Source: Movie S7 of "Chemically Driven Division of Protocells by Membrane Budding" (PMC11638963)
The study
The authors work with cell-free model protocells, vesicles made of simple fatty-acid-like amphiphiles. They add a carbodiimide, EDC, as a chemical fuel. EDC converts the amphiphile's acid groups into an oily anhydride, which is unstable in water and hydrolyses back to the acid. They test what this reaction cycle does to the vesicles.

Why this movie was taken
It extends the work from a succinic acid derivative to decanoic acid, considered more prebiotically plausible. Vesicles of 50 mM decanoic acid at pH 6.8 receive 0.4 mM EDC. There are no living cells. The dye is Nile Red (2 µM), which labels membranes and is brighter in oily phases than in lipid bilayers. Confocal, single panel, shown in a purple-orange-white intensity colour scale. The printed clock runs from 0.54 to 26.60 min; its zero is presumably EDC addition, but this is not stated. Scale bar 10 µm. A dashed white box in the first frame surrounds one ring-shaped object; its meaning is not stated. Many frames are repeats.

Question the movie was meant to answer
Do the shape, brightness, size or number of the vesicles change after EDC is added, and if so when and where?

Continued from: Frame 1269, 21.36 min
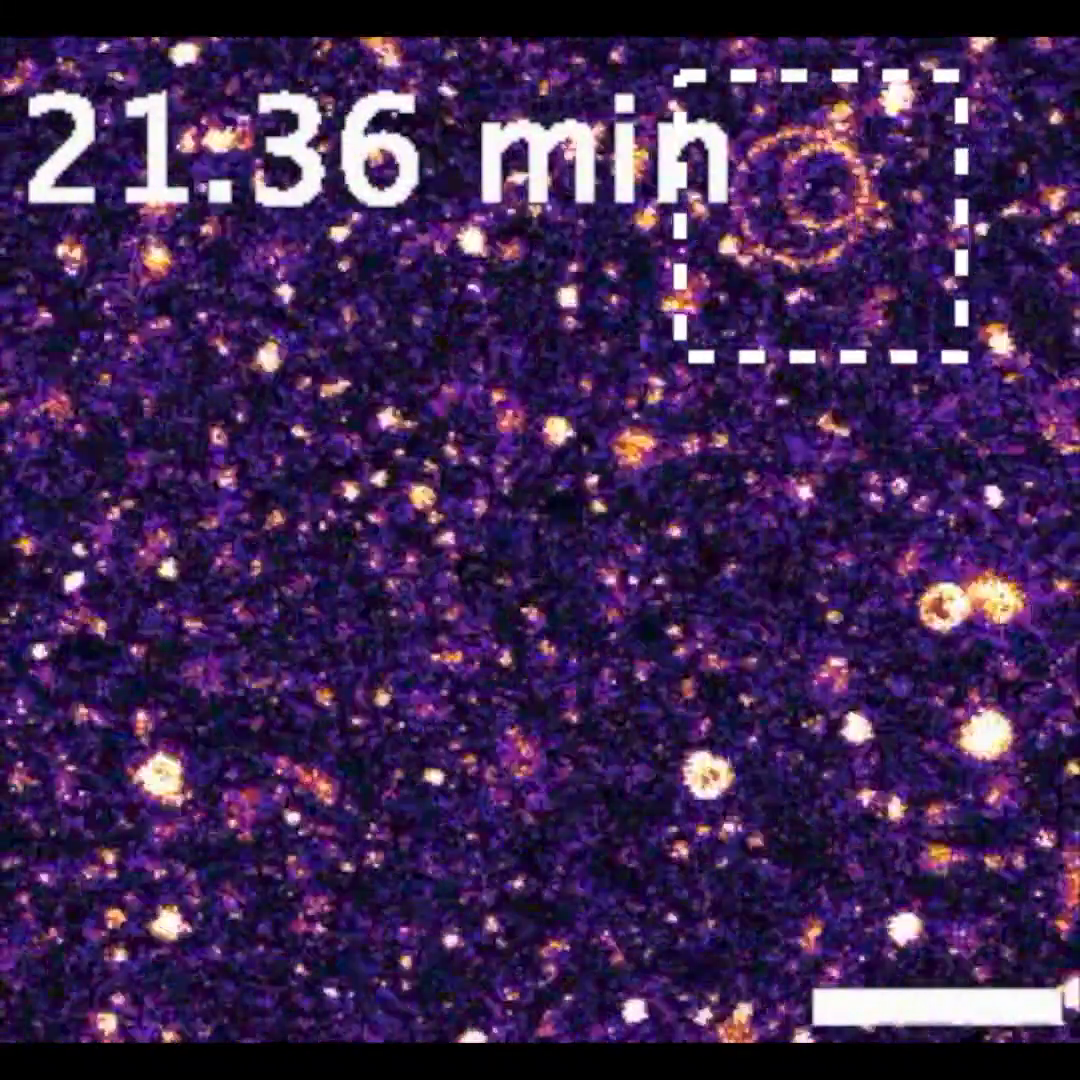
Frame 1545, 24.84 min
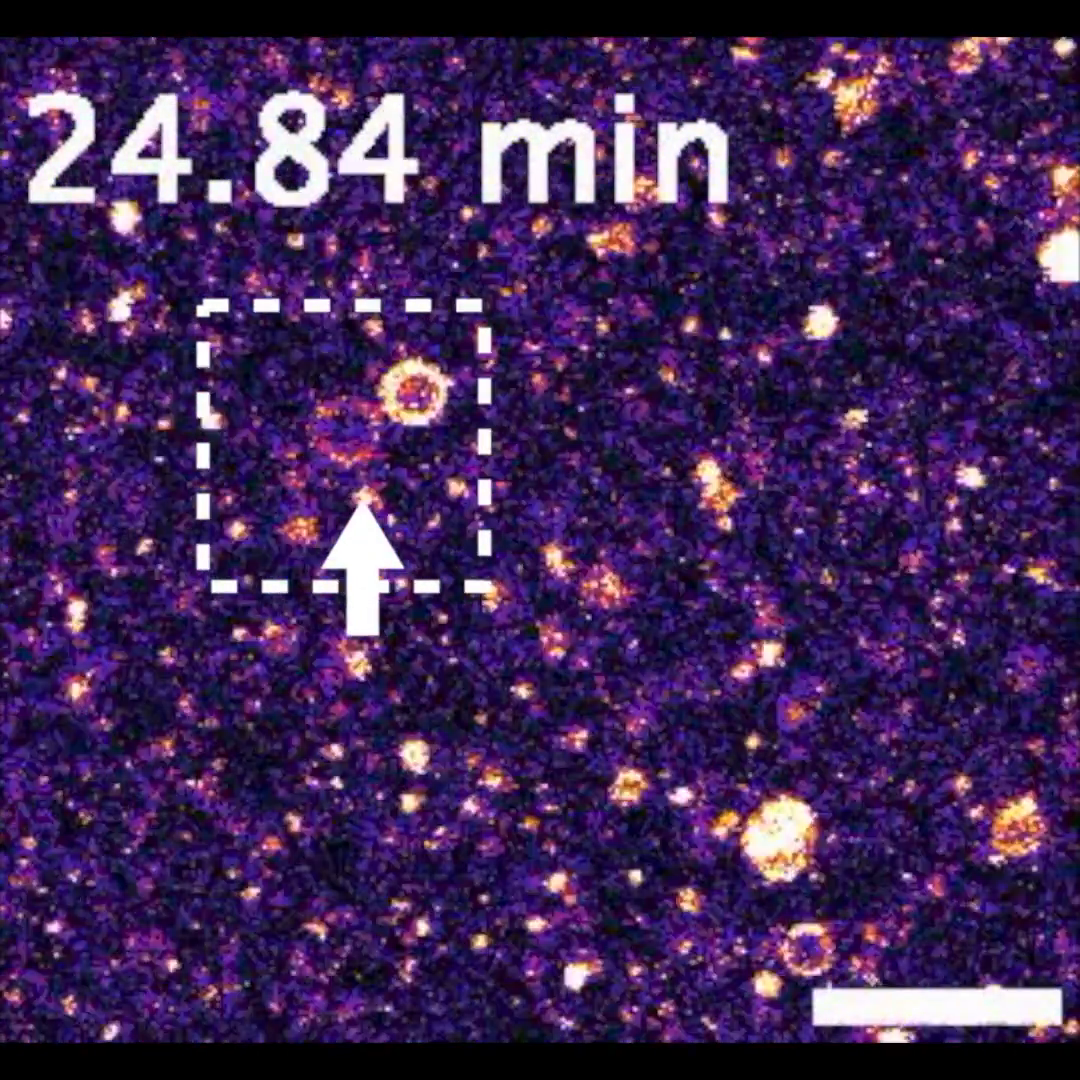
The mother protocell changes from a nested vesicle into a joined pair, which the authors mark "Second division". The nested outline, about 5.4 µm across, lasts to 21.74 min. By 21.82 min a nearly straight Nile Red-labelled wall crosses a two-lobed outline about 6 µm long and 4 µm wide. A round outer membrane cut off-centre would not look pinched, so real remodelling is likely. The inner vesicle may have flattened against or pushed through the outer membrane, or the outer one may have constricted around it; the change is too quick to see. The pair fits the preceding 5.4 µm outline far better than an 8 µm vesicle, which favours real loss before it.

The lobes share their wall for over two minutes; the larger falls from about 4.2 to 3.4 µm after 23.20 min. The pair also tumbles. It looks like a single ring at 24.10-24.22 min, two touching rings at 24.32 min, an elongated pair at 24.40-24.50 min and a single ring again at 24.62-24.66 min, so one ring alone does not prove separation.

A bright ring about 2.7 µm across touches the pair at 24.32 min, is absent at 24.40 min, returns as a blur at 24.72 min and is sharp at 24.78 min, when the label appears. It outshines both lobes and enters from out of plane, so it is probably a bystander rather than a daughter. No final cut is visible by 24.84 min.

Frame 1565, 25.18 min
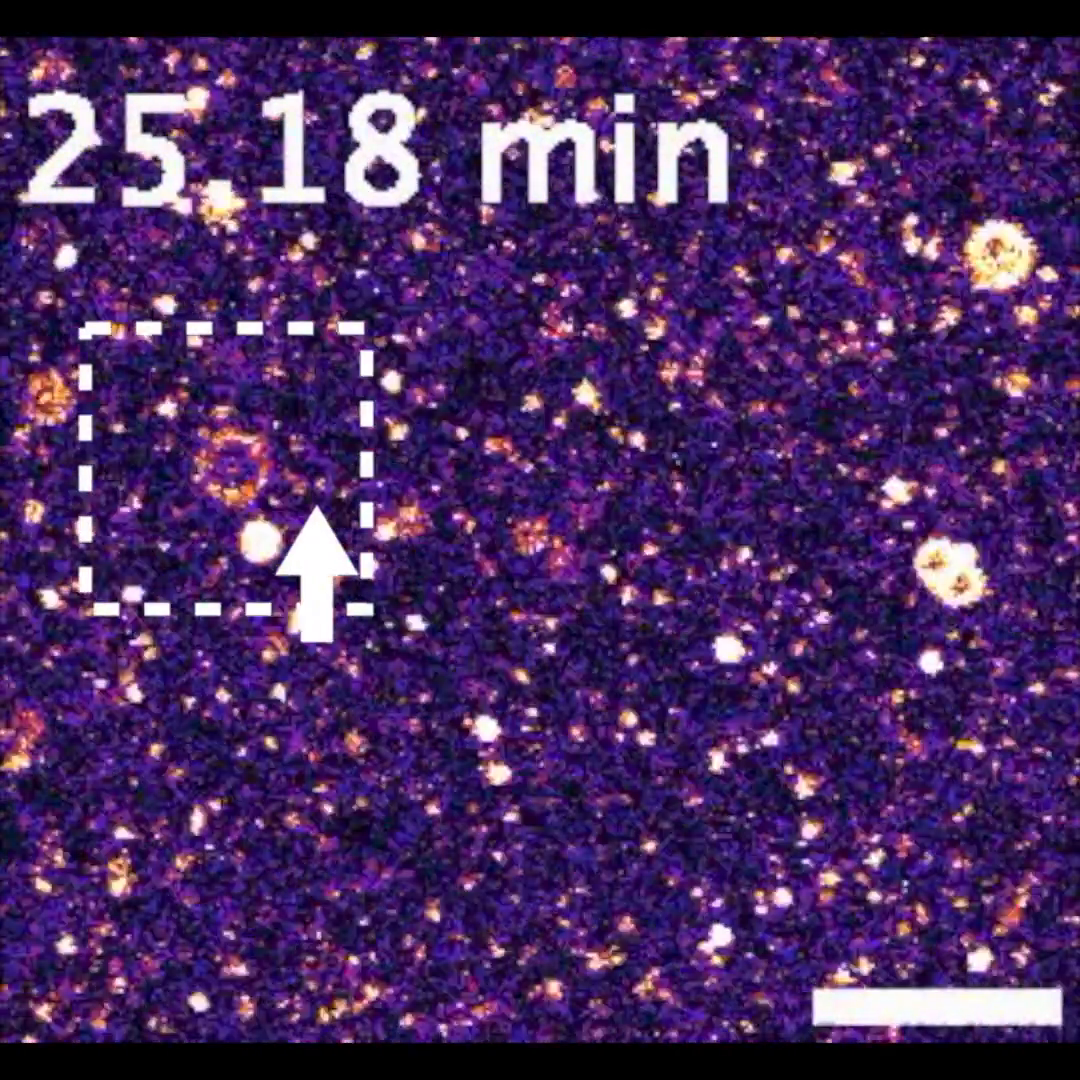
The second division is still unresolved, because the mother's remnant again appears as a joined pair before only one daughter-sized vesicle stays in view. The bright ring dims to a small patch by 24.88 min and is gone at 24.96 min, as expected if it leaves the plane. In its place, two equally faint Nile Red-labelled lobes share a wall and span about 5 µm, like the 23.94 min pair. This supports reading the bright ring as a bystander, not a daughter.

By 25.00 min a single faint ring remains. It blurs at 25.06 min, then is clear and closed at 25.10-25.18 min, about 3-3.5 µm across. The lobes may have separated and one drifted out of plane, or the joined pair may have rotated, as its switches between one ring and two before 24.72 min suggest it can; within about 2 s, no final cut is visible.

The surviving rim resembles the mother's late, faint membrane, consistent with a thin-walled product. A bright 1.7 µm sphere nearby at 25.18 min has no visible connection to it.

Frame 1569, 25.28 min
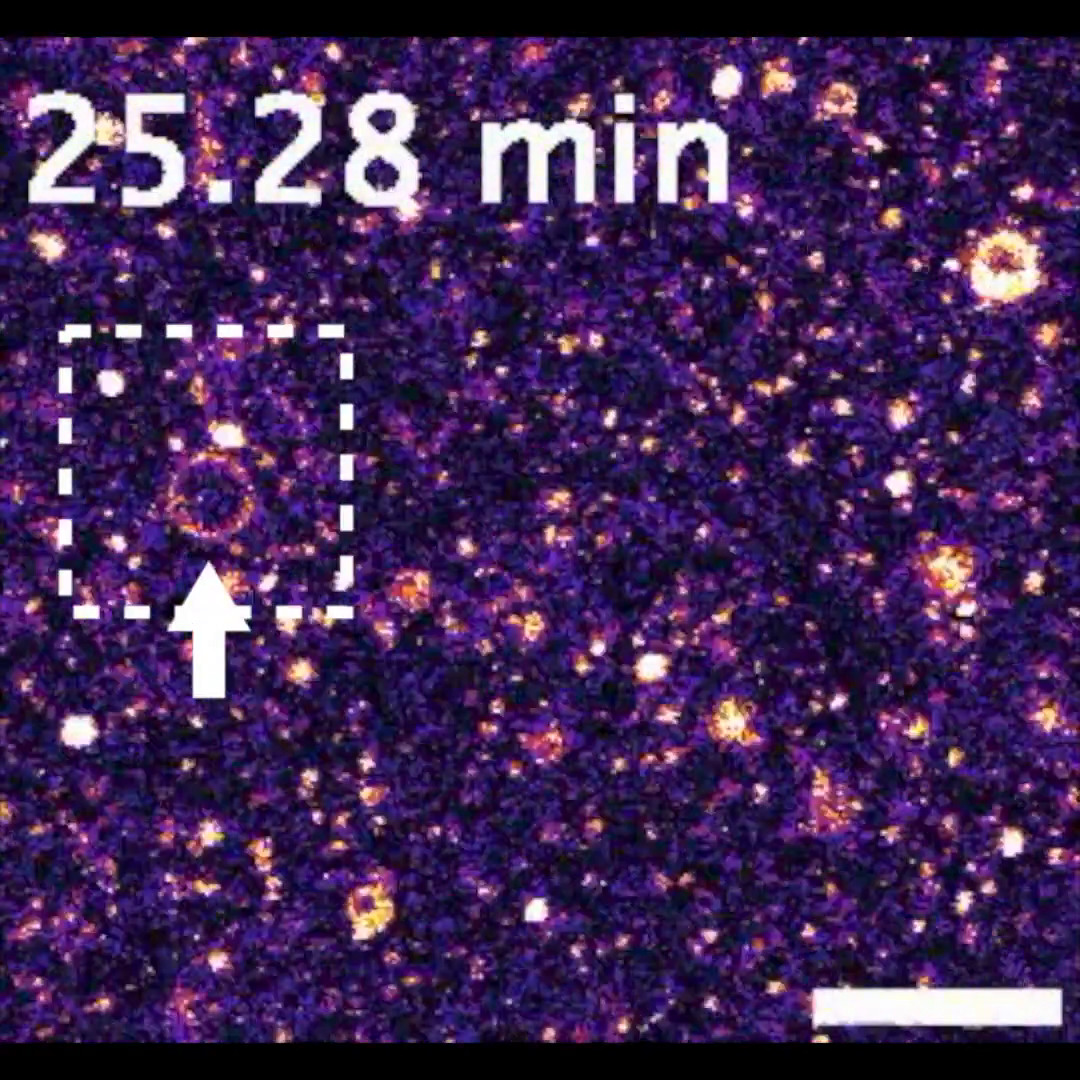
The thin-walled product stays closed, and nothing here shows it dividing or fusing. Its faint Nile Red-labelled rim widens from about 2.9 to 3.4 µm, mostly by 25.22 min. Growth that fast is unlikely, so the section probably moved closer to its equator.

The bright sphere touches this vesicle at 25.22 min but is gone from that side by 25.28 min, leaving the rim intact. Contact was therefore probably only transient. A smaller bright body now lies against the opposite side. It could be another particle, as a displacement of about 4 µm would be large for diffusion in under 4 s.

Beyond that body, a hazy, incomplete arc lies beside the vesicle. It could be the partner lobe returning to the plane, which would favour the joined pair having rotated over separation, but it is barely above background. A neighbouring bright two-lobed pair also becomes a diffuse patch by 25.28 min, showing that a pair can vanish from the section in seconds without separating.

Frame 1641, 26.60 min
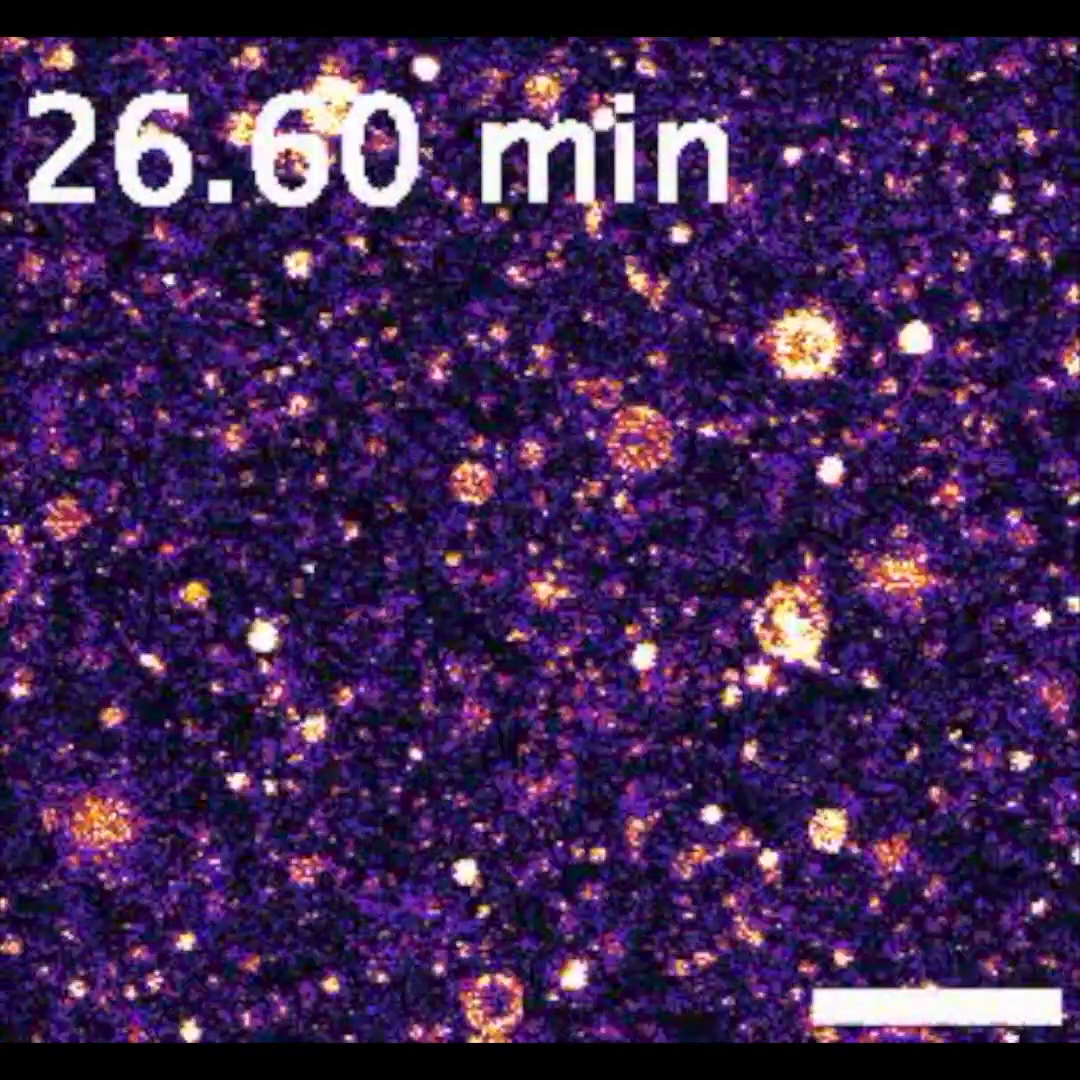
The product of the second division persists as a single closed compartment for over a minute before drifting out of the field by 26.60 min. Its faint Nile Red-labelled rim stays about 3-3.5 µm across, apart from a blur at 25.74 min, with no visible new division, fusion or regrowth. The hazy arc I considered a returning partner does not reappear beside it. A joined pair this small should tumble within tens of seconds, so this modestly favours separation over rotation, although the cut remains unseen.

Another faint, thin-walled arc passes the field edge at 26.18 min, so a dim rim alone cannot prove descent from the mother. Bright, thick-walled neighbours also persist; one blurs at 25.74 min and regains its ring by 25.96 min, as expected from a focus change.

Membrane compartments therefore outlast the observed remodelling. Without an anhydride measurement or unfuelled control, the frames cannot show whether the fuel is spent or caused the divisions.

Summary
Decanoic acid builds these protocells' membranes. EDC should convert up to about 1.6% of it to oily anhydride, which water then hydrolyses. The followed protocell is closed and about 8 µm across by 1.02 min. It has a bright Nile Red-labelled rim, a cluster of small attached vesicles with dim centres by 2.26 min, and internal membrane from 0.76 min. From 4.84 min two enclosed vesicles, about 3.3 and 6 µm across, are clear. Between 9.28 and 9.60 min the cluster leaves the rim and the bright outer layer retracts as an arc, leaving a faint wall of almost the same diameter. By 10.08 min about five small vesicles, which the authors label daughters, lie outside and move away. From 11.28 min the mother is a thin-walled vesicle around the larger enclosed one. Between 19.84 and 19.96 min its profile drops to about 5.4 µm. At 21.82 min it becomes a two-lobed pair, and from 25.00 min one faint, closed vesicle about 3-3.5 µm across remains, drifting away by 26.60 min. Anhydride may have driven these steps, but that is inference.

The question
Partly answered. After EDC is presumably added, one protocell changes wall brightness, shape and probably number. The clearest event is at 9.28-9.60 min: the rim falls to about a third of its displayed brightness or less, matching the enclosed vesicles' walls, which do not dim. This points to loss of outer bilayers rather than focus or bleaching. Small vesicles are beside it afterwards, although detachment is unseen and a thick-walled neighbour was already close. The mother's size holds near 8 µm until 19.84 min. The later narrowing may be real loss or an off-centre section. The pair is real remodelling, but its final separation is unseen, and the bright ring under the "Second division" label is probably a bystander. Population counts cannot be judged because vesicles drift through the plane. Without a pre-fuel frame or unfuelled control, the movie cannot show that EDC caused these changes.

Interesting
1. The first division looks like shedding of an outer coat: the bright layer retracts toward one side over roughly 15 s while an inner, nearly equal-sized membrane stays closed. I am fairly confident the layer goes, less so that it is bilayers rather than an oil film, and its conversion into the daughters is a guess. Spectrally resolved Nile Red imaging during the event, with cryo-electron microscopy before and after, would tell bilayers from oil.

2. Enclosed vesicles predate the shedding, and a small bright inclusion stays inside the larger one through it, into the nineteenth minute. Nested architecture may protect contents while outer layers are lost. This is one vesicle, and Nile Red does not mark contents; a lumen dye in each compartment would test it.

3. The abrupt narrowing at 19.84-19.96 min is followed by a very steady outline, then a two-lobed pair that suits the smaller size. That favours real membrane loss, but more particles enter the plane around then and one off-centre section would fit both rings. This is unresolved; fast z-stacks through the event would settle it.

